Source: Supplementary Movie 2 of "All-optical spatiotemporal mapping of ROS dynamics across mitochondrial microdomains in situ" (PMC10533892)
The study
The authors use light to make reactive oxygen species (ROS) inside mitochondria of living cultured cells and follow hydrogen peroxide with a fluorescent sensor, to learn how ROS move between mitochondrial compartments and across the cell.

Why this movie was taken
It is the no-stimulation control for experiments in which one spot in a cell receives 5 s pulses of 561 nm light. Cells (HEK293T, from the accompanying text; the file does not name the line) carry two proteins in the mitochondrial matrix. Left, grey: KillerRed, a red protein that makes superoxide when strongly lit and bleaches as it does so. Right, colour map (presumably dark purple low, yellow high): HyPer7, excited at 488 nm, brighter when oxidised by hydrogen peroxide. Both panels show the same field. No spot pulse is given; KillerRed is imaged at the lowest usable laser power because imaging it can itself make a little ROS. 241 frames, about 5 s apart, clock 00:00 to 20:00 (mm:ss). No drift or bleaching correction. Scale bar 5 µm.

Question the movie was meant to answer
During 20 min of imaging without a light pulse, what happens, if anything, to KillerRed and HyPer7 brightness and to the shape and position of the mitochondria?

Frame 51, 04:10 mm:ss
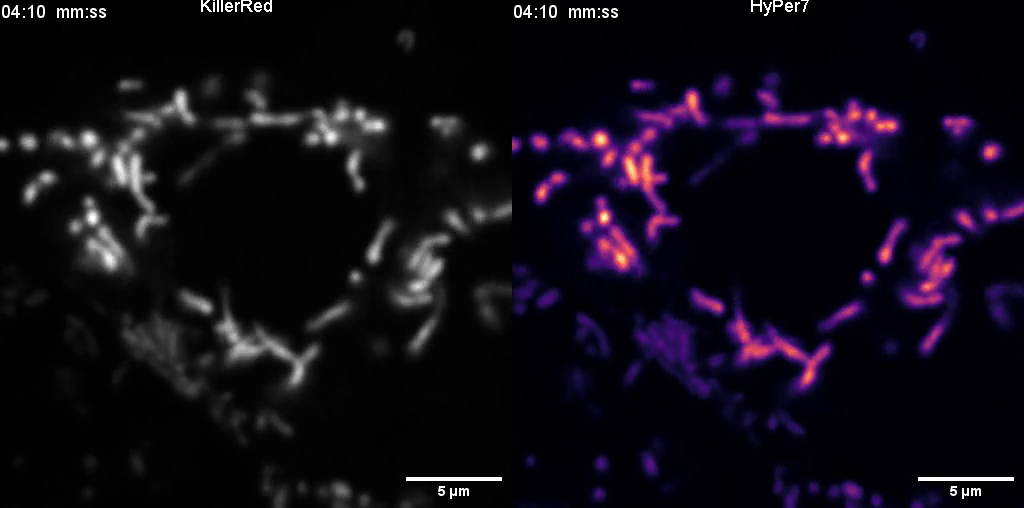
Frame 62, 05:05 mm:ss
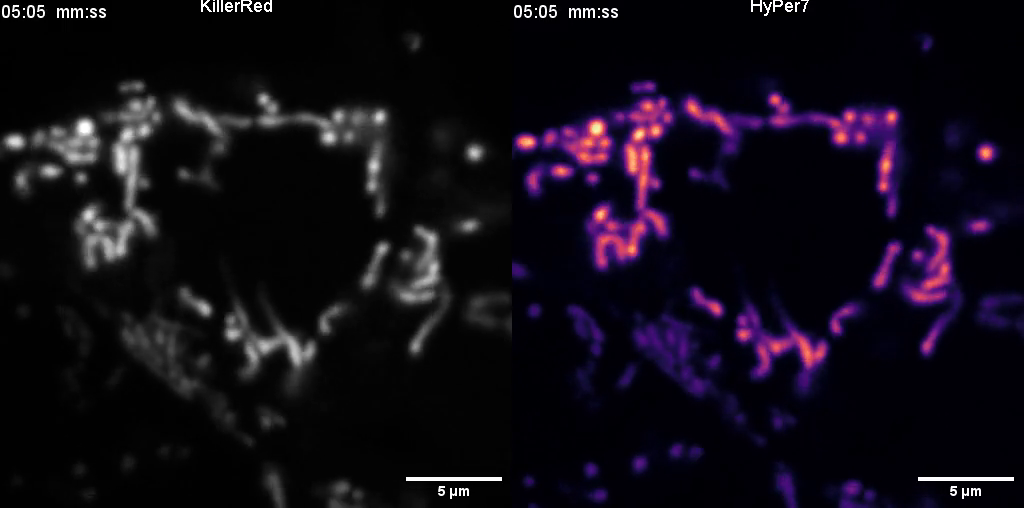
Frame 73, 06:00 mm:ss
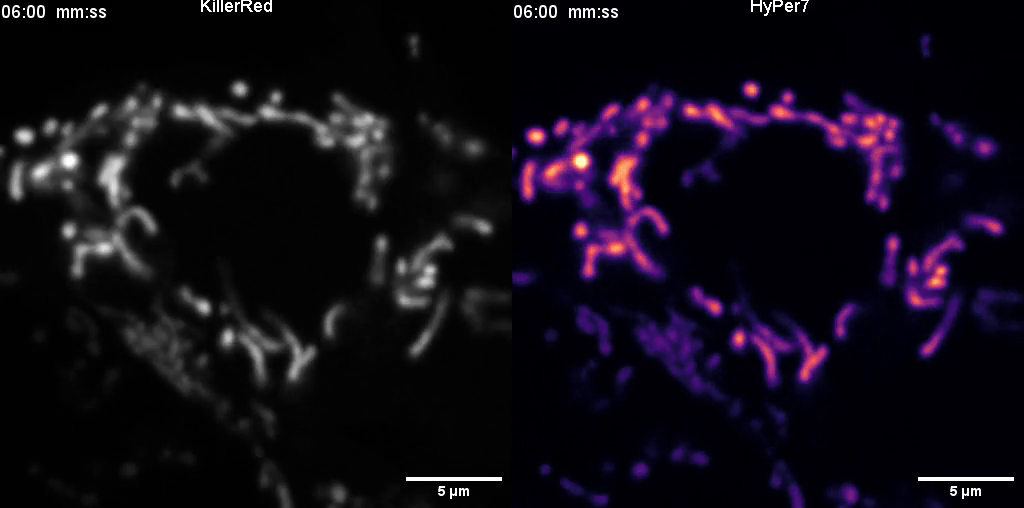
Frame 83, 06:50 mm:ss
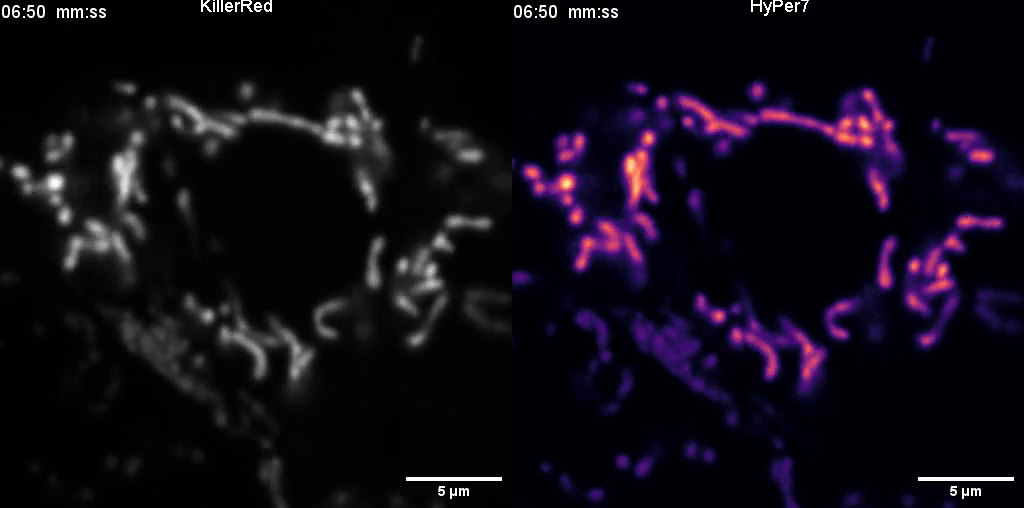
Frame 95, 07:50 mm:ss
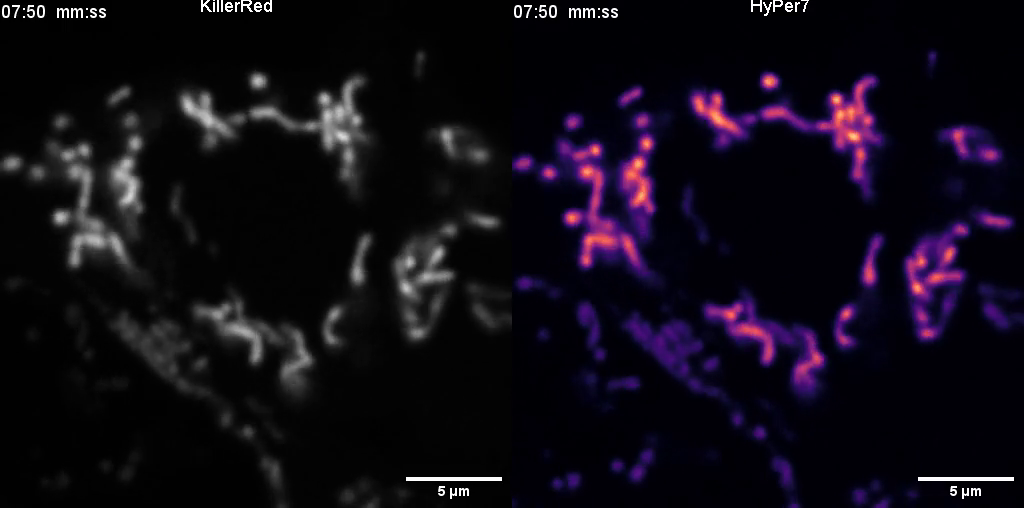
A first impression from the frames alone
A side bud becomes a separate round mitochondrion twice, at nearly the same place. Seen: at 04:00-05:05 a short bud stands on the outer side of the upper tubule. By 06:00-06:15 it is a separate bead, and a bead is still parked there in sampled frames until about 10:50, while the tubule below bends and straightens. At 18:20-19:00 a second outward branch turns into a bead, about 1 µm from the first site by the scale bar. The notes covered only the second event. Known: division near a tip that releases a small daughter is distinct from midzone division and has been linked to ROS and degradation. Inference: this may be a preferred site for shedding small daughters, fixed by a lysosome, ER contact or microtubule crossing. Chance is possible with only two events, and the bead's link could lie out of plane.

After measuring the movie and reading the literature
Apparent repeat bud shedding is mostly bead traffic
Of two supposed bud-shedding events in one cell, one was several small round mitochondria meeting beside a tubule and only one was a visible break, of a side arm already minutes old, so the movie does not show a repeated bud-shedding site.

What cannot be tested comes first: there is one optical plane and no organelle marker, so neither true separation nor a cause can be proved, and with one real break there is no statistic for a preferred site.

The claim was that a side bud became a round mitochondrion twice at nearly the same place. Viewed in every frame, 1 of 2 events in one cell shows a separation and 0 of 2 shows a fresh bud rounding off into a lasting bead.

In event 1 the "bud" is two beads. The lower stands beside the tubule from frames 13-15. The upper is free at the upper left at frames 30-31 and travels in to stack on it by 46-49; the valley beneath it fills from 0.16 to 0.82 of peak, the order of arrival, not shedding. A third bead comes into focus above them, KillerRed 9 at frame 40 rising to 166 at frame 57, when all three are visible. A bead then stays parked until about 11:25.

Three results speak against a clean version of this. The third bead almost vanishes at 62-66, and as a bead returns at 68 the doublet dims, so the parked bead might be one of the doublet relocated. A ratio fingerprint did not settle it. And the lower bead itself seems to come off a tubule end at frames 11-14. None restores the claim: whichever bead parked, it was in place or free before the claimed budding at 04:00-06:15. But an earlier tip separation nearby is likely.

Event 2 is a visible break. Between frames 224 and 228 the gap intensity falls from about 132 to 45, in both channels by an independent measure. The arm was not a new bud; it descends from a taller arm minutes older. The fragment looks round for about five frames, then is a two-lobed rod, as a short mitochondrion tipping in depth would. The gap partly refills at the end, so fission is likely, not certain.

The two feet are 2.0 µm apart on a tubule rebuilt in between. No equivalent was seen in three other movies, but these are two cells, stimulated and sparsely sampled.

The figures that show this control plot population intensity and shape, not single buds. Branch separation and bead encounters are already described (PMC3359327). This is best closed as bead traffic misread from sampled stills, plus one ordinary separation.

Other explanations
(1) The parked bead is L or R moved across at frames 66-68: about 15%. For: doublet column loses signal as B brightens. Against: faint B already at the spot in frame 67 with the other bead still in place; about 1.5 µm needed in one or two frames against a 0.23 µm median step; the lost bead could have joined the tubule, whose ridge brightens from 152 to 197 at 65-72. This would be a bead moving, not a tubule budding.
(2) A preferred shedding site: about 5%. For: R's likely origin at 11-14 and the arm's break at 224-228 are both on the outer upper edge, roughly 2 µm apart. Against: different forms, tubule remodelled between, no marker, no chance comparison.
(3) Event 2 is tilt or overlap, not fission: about 25%. For: rod to round to rod shape and partial gap refilling. Against: gap in both channels for frames 226-231 and a distinct piece through 241.
(4) Imaging-light ROS: untested; no redox difference can be claimed from these 8-bit ratios.
(5) Duplicate frames, registration or compression: under 2%.

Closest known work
Nearest: PMC3359327 (opened, passages), fusion and fission sequences in whole HeLa and MEF cells, including a branched mitochondrion separating into small ones that re-fuse. Same: branch separation and bead-tubule encounters. Left as new: nothing beyond one more example.
PMC10998583 (opened, passages): tail-autotomy fission, 6-14% of spontaneous fissions; also summarises midzone and peripheral fission. Differs: the arm here is as thick as its parent, no thin tail seen, no force or DRP1 marker.
PMC7478960 (opened, passages): KIF5B-driven tubulation mainly at ER contacts; may explain side arms, not tested.
PMC8429648, PMC9314359 (search abstracts only): ER or lysosome contacts at division.

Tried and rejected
Inferno look-up for HyPer7 (residual 23.7) replaced by magma (7.8). The first neck measure picked wrong ridges in some frames and was replaced by a strip profile. The automatic bead track jumps from L to B at frames 49-51, so early identity rests on per-frame peaks. Ratio fingerprint of beads tried and inconclusive. The bead/tubule HyPer7/KillerRed ratio of 1.11 (IQR 1.02-1.16, 55 frames of one bead) is not used as redox evidence: display scaling is unknown and the brightness-matched values overlap between bodies. My earlier gap figures for event 2 were wrong and are corrected here.

